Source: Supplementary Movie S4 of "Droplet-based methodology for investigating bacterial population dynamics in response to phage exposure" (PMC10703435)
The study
The authors trap picolitre water-in-oil droplets holding E. coli, with or without phage, in a microfluidic chip and follow the bacterial populations by time-lapse fluorescence microscopy.

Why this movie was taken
It shows one droplet of E. coli mixed with the RNA phage MS2 just before loading. In the paper's MS2 droplet experiment the strain is TB193 F+ (K-12 MG1655 derivative; the F plasmid encodes the pili MS2 attaches to), at about 7 phage per bacterium, in LB medium at 30°C. Bacteria constitutively express superfolder GFP (white); droplet GFP intensity serves as a proxy for population size. Phage are not labelled. Single focal plane about midway through the droplet (trap 60 µm wide, droplet 15 µm high), so some cells are out of focus. One image every 3 min; printed clock 17 to 224 min, probably counted from phage addition (not stated for this file). Scale bar probably 10 µm (stated for Movie S1).

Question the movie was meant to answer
How does the bacterial population in a droplet change over time in the presence of MS2?

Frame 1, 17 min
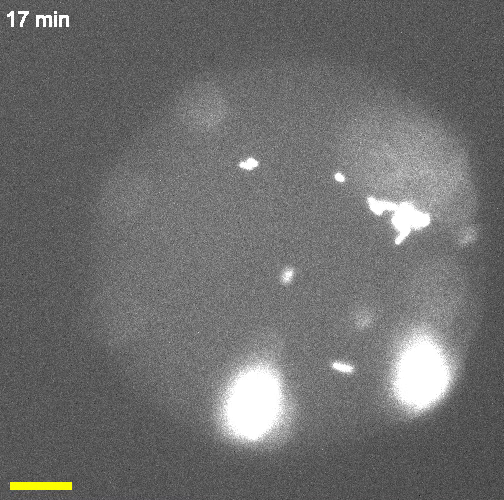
The system is a closed picolitre world: an LB droplet in oil, where E. coli can grow but neither cells nor phage are replenished. The bacteria make superfolder GFP constitutively, so fluorescence reports intact, GFP-holding biomass, rising with growth and falling if lysis spills the protein. From other work, MS2 binds the side of F pili through its maturation protein, and its RNA genome enters the cell. Host ribosomes translate it directly into coat, replicase and the lysis protein L, which leads to envelope rupture and release of thousands of virions. With about seven phage per bacterium, most piliated cells could be infected early; cells without pili at that moment would escape. The experiment asks whether growth or lysis wins.

At 17 min the population looks intact. Single rods a few micrometres long, such as the one between the two large glows, hold bright GFP, and no cell is visibly lysing. Much of the biomass is clustered: one irregular aggregate is in focus, and the two large glows are probably aggregates above or below the focal plane. F pili may promote this clumping, though the frame cannot show it. Infection may already be under way, since unlabelled phage and intracellular RNA replication are invisible here. The faint haze inside the droplet is probably medium autofluorescence plus out-of-focus cells.

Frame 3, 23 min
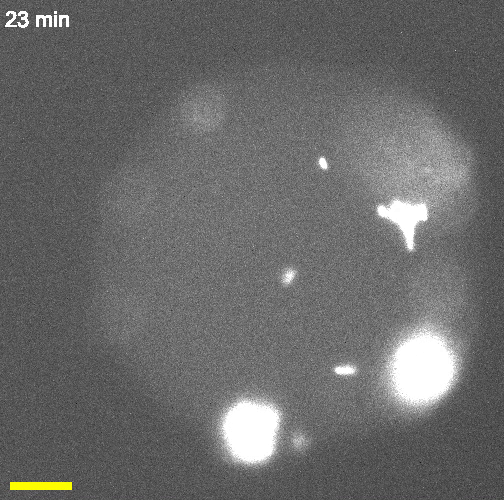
The bacteria are probably still in the latent phase, with cells intact while any MS2 inside them makes replicase, coat and new RNA. In other work, MS2 lysis starts roughly 40 min or more after infection at 37°C, and 30°C should delay it. The single rod between the two large glows fits this: it turns slightly but keeps its length and GFP. At a plausible LB growth rate, six minutes would add only about a tenth to its length, too little to judge here.

What does change is position. Cells in the focused aggregate reorganise, one side arm standing apart at 20 min and rejoined by 23 min, so the contacts are probably loose and flexible. The lower-left cluster moves toward the droplet edge and sharpens, consistent with drifting nearer the focal plane. The pair of cells in the upper part of the droplet is gone by 20 min; it more likely left focus or joined a clump than lysed, though this plane cannot exclude lysis. Drift and swimming cannot be separated at this interval.

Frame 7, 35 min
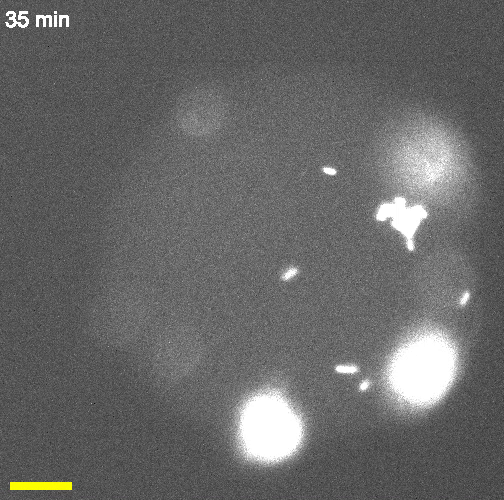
The bacteria are probably already growing, and no lysis is visible. The three isolated rods that can be followed, in the upper droplet, near the centre and between the two large glows, all remain present and GFP-bright. Any infected cells are probably still building coat, replicase and RNA; in MS2, L translation is kept low by its coupling to coat translation, which helps delay lysis.

Growth is uneven between cells. The central rod lengthens from about 2.5 to 2.7 µm and gains GFP signal, whereas the rod between the glows gains only a few percent over the same 12 minutes; a 40-minute doubling would add about a fifth. Tilt and focus affect both, so neither alone fixes a rate. The area of bright biomass also rises by roughly a tenth, which points the same way.

Free cells move in and out of the plane: one rod is seen only at 29 min, and the small cell beside the unchanged rod arrives at 35 min, so it is not that rod's daughter. The upper-right glow becomes compact by 26 min, probably a clump consolidating or nearing focus, while the focused aggregate keeps rearranging its arms.

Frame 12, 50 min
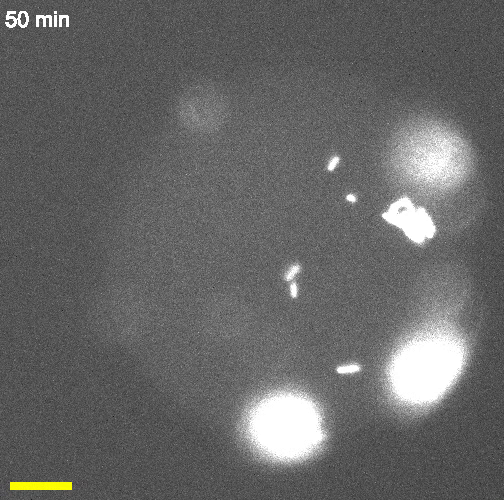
The population is growing and shows no sign of lysis. Its bright biomass covers about 15% more area than at 35 min, with both large clumps broader. The central rod lengthens from about 2.7 to 3.1 µm with more GFP in it, and the rod between the clumps from about 3.45 to 3.8 µm, neither dividing. Because single held cells gain along with the clumps, cell recruitment or a focus shift is unlikely to explain everything. No followed rod swells, fades or bursts, which fits either uninfected cells or MS2's latent phase continuing at 30°C.

The focused aggregate is held together only loosely: cells separate from it at 41 min, and by 50 min it is compact again, with cells arching around a gap. F pili could make such flexible contacts, but other adhesins could too.

Some cells roam while others are held. The central rod and the one between the clumps barely move, less than free diffusion would allow, so they are probably stuck, perhaps to the oil interface. The cell beside the central rod at 50 min is a visitor, not a daughter, because that rod has not shortened.

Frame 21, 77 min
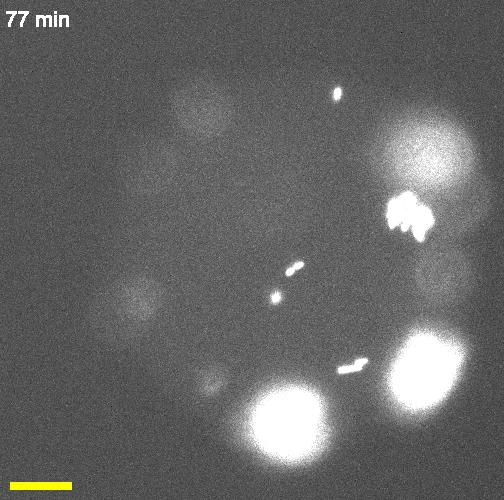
The population keeps growing without visible lysis, and a few cells seem to be completing their cell cycle. The central rod has lengthened to about 3.5 µm by 68 min, and from 71 min it resolves as two joined lobes with a midcell constriction, so it is probably septating. It turned and sharpened at that moment, so focus may have revealed an older constriction. Its length and total GFP barely change across the turn, which argues against replacement by two other cells. Its turn suggests a looser hold than its earlier stillness implied.

The rod between the clumps, about 4.1 µm long at 74 min, has a short neighbour at 77 min that takes the pair to more than 5 µm. Growth cannot add a micrometre in three minutes. A roaming cell probably attached, or a cell hidden above or below tipped into the plane.

The focused aggregate closed its gap by 65 min and then put out short arms. Both large clumps are broader again by more than a tenth, so gain outweighs any loss, although scattered lysis inside them could go unseen. Infected cells may still be latent, or piliation and infection may be uneven.

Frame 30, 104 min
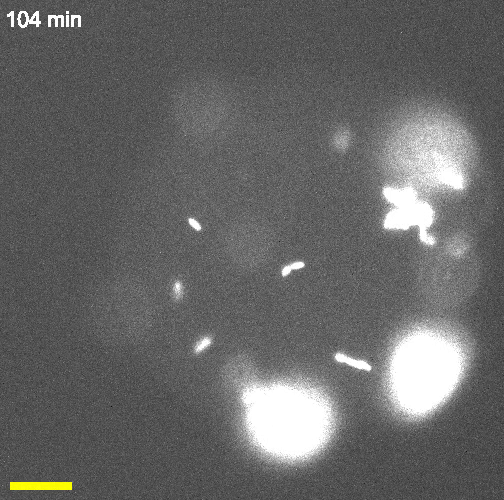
The bacteria keep growing and still show no visible lysis. Between the two large clumps, the offset neighbours line up pole to pole, and from 101 min they turn together; the chain lengthens from about 5.5 µm at 80 min to 6.2 µm by 104 min. That implies a doubling time of a little over two hours, although tilt makes this rough. The central pair lengthens from about 3.6 to 4.2 µm and bends at its junction in both directions. Such a flexible joint suggests that septation is complete or nearly so, with the daughters still attached at their new poles. Both large clumps also broaden, by about a tenth and a sixth.

Clumps are exchanging cells with the free population: the lower clump carries a protrusion at 92 min, more cells settle against it at 101 min and a bulge follows, while the focused aggregate opens into lobes and puts out a new arm. Roaming cells keep passing through the plane, so their changing number is not a count of births. Persistently intact, elongating cells make uninfected survivors or weak infection more likely, but delayed lysis remains possible.

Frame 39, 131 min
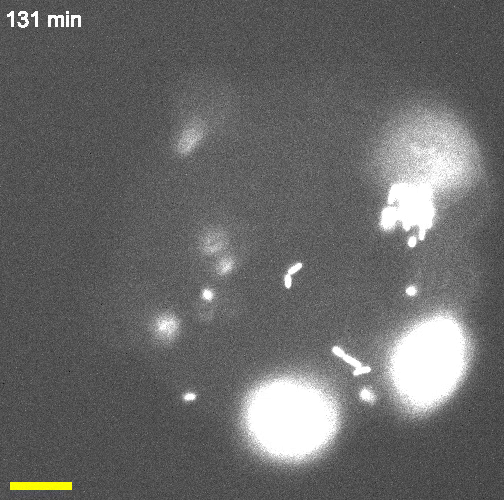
The bacteria are still growing and probably dividing, with no burst or fading in the cells that can be followed. The central pair bends sharply by 107 min and stays hinged at the narrow junction. This strengthens the case for two complete daughters held at their new poles. Their combined length, measured along the bend, rises from about 4.2 to 5.2 µm, a doubling time near an hour and a half to two hours.

Between the two large clumps, a short rod lies across the chain's end from 122 min. The chain's end-to-end length hardly changes at that moment and its outline gains less than a whole cell, and that end was already thick at 119 min. An overlapped cell therefore probably slipped sideways, though capture of the free rod nearby at 119 min remains possible.

The focused aggregate packs together while rods fringe its edge, and the bulge on the lower clump is gone by 113 min, its cells absorbed or departed. More free cells appear at 131 min, but turnover through the plane prevents a count. Intact growth this late probably means these cells escaped productive infection, perhaps by lacking pili; hidden lysis inside the saturated clumps remains possible.

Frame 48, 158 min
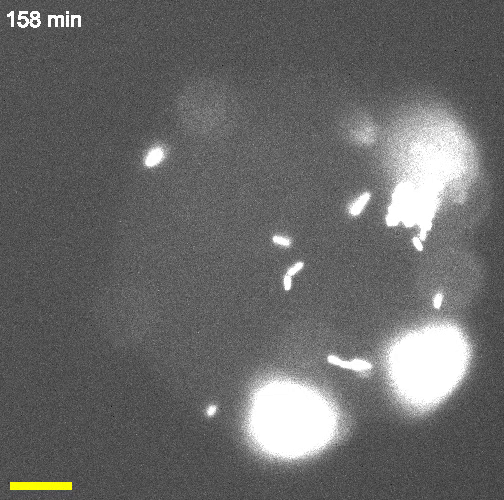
The bacteria keep growing and still show no burst or fading in the cells that can be followed, more than two hours on the clock. The central pair keeps its hinge and lengthens along the bend from about 5.2 to 5.7 µm, which suggests both daughters are elongating while still joined at their new poles. Bright biomass covers about a tenth more area than at 131 min. At 155 min, a roaming rod of about 5 µm in the upper droplet shows a midcell constriction, so division is probably not confined to held cells.

Between the large clumps, the crosswise rod swings into line by 149 min. At 152 min a round profile stands clear of the chain's shortened end, probably that cell tipped on end, and by 155 min it lies against the chain again. Its cells then overlap, so the chain's roughly 7 µm length gives no growth rate. The contact is therefore loose enough to open and close within minutes.

Several roaming cells appear as close pairs, probably recent sisters or small adhering groups. The clumps reshape without clear loss. Their saturation could mask partial lysis, but the visible cells fit uninfected survivors better than a merely prolonged latent phase.

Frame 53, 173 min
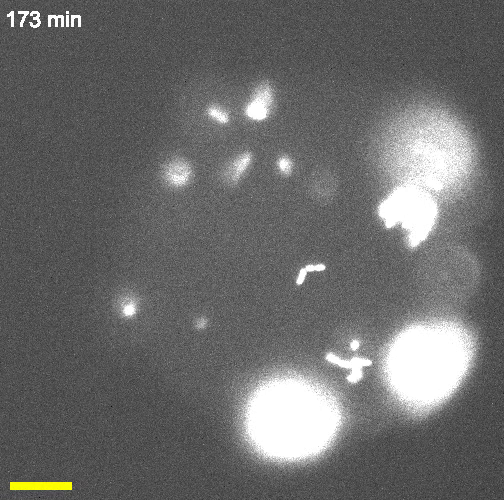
The bacteria are still growing and are probably entering another round of division, nearly three hours in on the clock. The central pair's combined length along the bend rises from about 5.7 to 6.1 µm. From 167 min one of its two cells shows a faint constriction near its middle, as expected if FtsZ-guided septation has begun there. The pair turned and shifted by about 2.5 µm as this appeared, so focus could contribute. A roaming rod of about 5 µm passes near the centre at 164 min with a similar constriction.

The chain between the large clumps gains cells by capture: several short rods lie against and across it by 170 min and form a cross at 173 min, far too fast for growth. They probably came from the free population or a neighbouring clump. Pili, other adhesins or chance crowding could hold them.

The focused aggregate puts out an arm at 170 min that is gone by 173 min. No followed cell bursts or fades, so productive MS2 infection remains undetected here.

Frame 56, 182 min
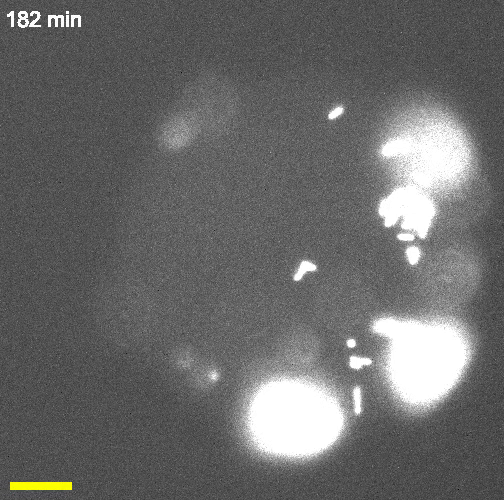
The bacteria are completing divisions and redistributing among groups, still without a visible burst. In the central pair, the constricted cell keeps two lobes until 179 min. By 182 min that arm is abruptly shorter and thicker while the group's outline loses almost no area, most simply because its two halves folded against each other at the constriction. A single rigid rod could not fold this way, so the constriction was probably real septation, making three cells, although tilt could look similar.

The group between the large clumps breaks up. By 176 min it has lost not only the recently captured lower cells but also its long arm, which lay where the rod followed since the start had been held for more than two and a half hours. A free rod of matching length, about 4 µm, lies below at 182 min and may be that arm. Detachment is likelier than lysis, since neighbours break contact together, but lysis between frames cannot be excluded.

Cells also separate from the focused aggregate's lower edge, while both right-hand clumps gain protrusions. Fewer roaming cells are visible at 182 min; some may have joined those clumps or left focus, so this is no evidence of killing.

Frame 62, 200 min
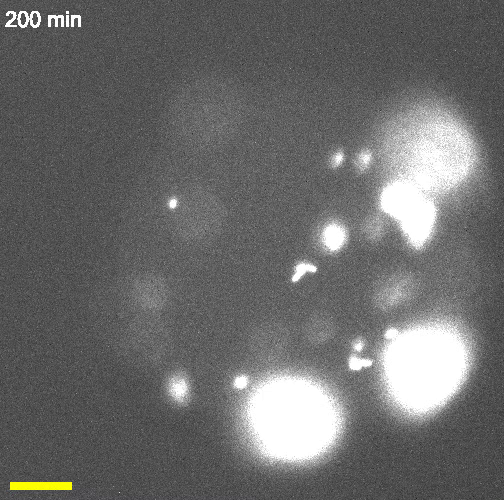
The bacteria persist as intact, mobile biomass past three hours, but the population's expansion has become hard to see: bright biomass covers about the same area at 200 min as at 182 min. Limited nutrients or oxygen, saturation of the thick clumps, or growth offset by hidden loss could each explain this. Exchange between clumps and free cells now dominates. The cells below the focused aggregate did not leave for good: one rod lies closer at 185 min, and by 188 min both are absorbed or gone while the aggregate's lower end draws to a point. By 194 min the aggregate forms two joined lobes, again suggesting flexible contacts.

More of the roaming biomass now travels as small groups, notably at 191 and 194 min and beside the central cells at 200 min. Incomplete sister separation or adhesion could produce these groups; they are not a count of births.

The central group opens its angle at 194 min and bends back by 197 min, its middle still thick. This favours a folded third cell over a lost one, though its length shows no clear gain.

The rod below the small cluster is gone by 185 min, probably moved away, although lysis between frames is possible.

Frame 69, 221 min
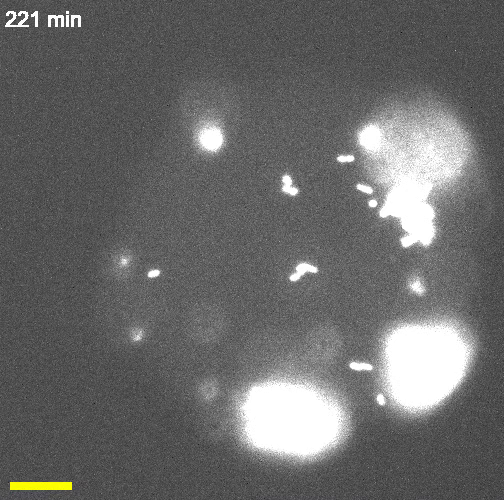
The bacteria remain intact and keep swapping between clumps and the free population, nearly 3.7 hours in on the clock, while the area of bright biomass stays near its 200 min level. The central group stays hinged, bright and thick in its middle throughout; its ends spread slowly from about 4.5 to 5 µm apart as the hinge opens, with no clear growth. Between the large clumps, the small cluster has opened by 203 min into a two-lobed chain of about 3.8 µm, which flexes but stays in place, so its companions probably detached. A rod near the upper clump also holds its position and GFP as it comes into focus.

The focused aggregate puts out an arm from 203 to 209 min, then loosens into lobes by 221 min, with rods at its edge and free cells nearby. The lower clump flattens and widens without clear loss.

A free chain with about three lobes at 206 min fits incomplete sister separation. The droplet shows no population-wide clearance by MS2; without a matched phage-free control, its slow late growth cannot be blamed on phage.

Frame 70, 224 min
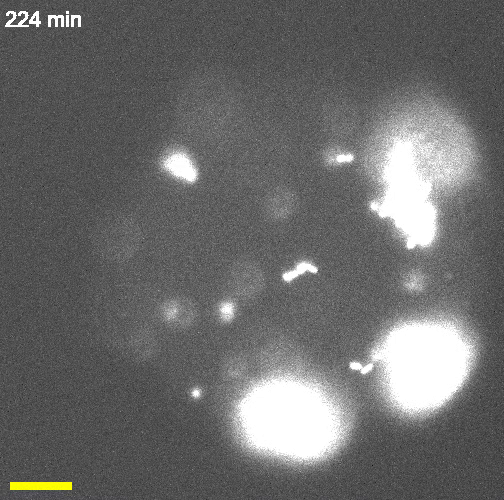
The bacteria end the movie intact, with flexible cell contacts still rearranging. The central group abruptly gains a lobe at its far end, on the arm opposite the one that shortened at 182 min, taking its length along the bend from about 5.4 to 6.5 µm. Its middle stays as thick as before, and its outline gains nearly 2 µm², about one short cell. Growth cannot add that much in three minutes, and the folded cell has not visibly swung out, so a free cell probably attached there, or one hidden out of plane swung into view. The change therefore does not settle how many of these cells are sisters.

The two-lobed chain between the large clumps bends from nearly straight to a V, as two cells joined at a completed septum could do. The free cells beside the focused aggregate are mostly no longer separate as it extends upward, so some probably joined it. The three-lobed group above the central cells more likely left focus than burst.

At 224 min, persistent GFP-bright cells show no population-wide collapse under MS2. Uninfected survivors remain the likeliest explanation, but infection and losses inside the saturated clumps stay unseen.

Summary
In a closed LB droplet, E. coli growth competes with MS2, which from other work enters via F pili and directs host ribosomes to make new virions and a lysis protein (PMC10610835). Constitutive GFP reports cells that keep their envelopes. At 17 min the population was intact, mostly in clumps with a few single rods, and it grew from the first frames. Bright biomass covered about twice the area by 150 min, and each clump and the free cells gained together; after about 160 min this expansion nearly levelled off. A central rod lengthened from about 2.5 to 3.5 µm by 68 min, showed two joined lobes from 71 min and bent sharply at the junction by 107 min. It reached about 6 µm along the bend by 173 min, with a further constriction. The group folded at 182 min and gained a lobe at its other end at 224 min, probably a captured cell. Throughout, the clumps traded cells with the free population: the group between the large clumps gathered cells by 173 min and by 176 min had lost most of them, including an arm held since early in the movie.

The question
The movie answers in part. The visible population expands for about two and a half hours, then persists to 3.7 hours, with no population-wide collapse. The frames at 17, 77, 131 and 224 min show this best. Such a collapse would have been seen: in the same paper's T7 droplet (Movie S2) nearly all GFP-bright cells vanish between about 86 and 134 min. That droplet also shows cells disappearing within one 3-minute interval and leaving no residue, so a single cell lost between frames here could have lysed. The clumps are saturated and their area understates biomass, so the growth rate is approximate and partial lysis could hide. The phage-free droplet (Movie S1) begins sparse and cells keep entering its plane, so it is no matched control. The movie cannot tell whether MS2 slowed growth, killed a minority, or infected any cell.

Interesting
First, growth slows. The area of bright biomass doubles in roughly 100 minutes early on, but at a pace of about five hours after 140 min; the central pair's length doubles in about two hours. Well under an hour would be expected in LB at 30°C. The Qβ droplet (Movie S5) also levels off, by about 200 min, and the phage-free one later, so the plateau need not be phage killing. Poor oxygen supply, nutrient use, infection burden or clump saturation could explain it. I am fairly sure of the slowing, not of the cause. Phage-free and F-minus droplets matched for starting density, at lower exposure, would separate these.

Second, clumps are flexible and exchange cells within minutes, which I am fairly sure of. F pili, which extend and retract, or antigen 43 might hold them, and dense packing might shelter cells from phage. MS2 itself has been reported to detach F pili during entry (PMC10610835), so pili should be watched too. Pilin and antigen 43 mutants, with labelled MS2 and labelled pili, would test these ideas.

Third, probable sisters stay hinged for well over an hour, suggesting delayed separation after septation. I am moderately sure until 182 min, since capture could mimic it and probably did at 224 min. A membrane stain, with photobleaching of GFP in one lobe, would show whether their cytoplasms are separate, and lineage tracking whether they are sisters.

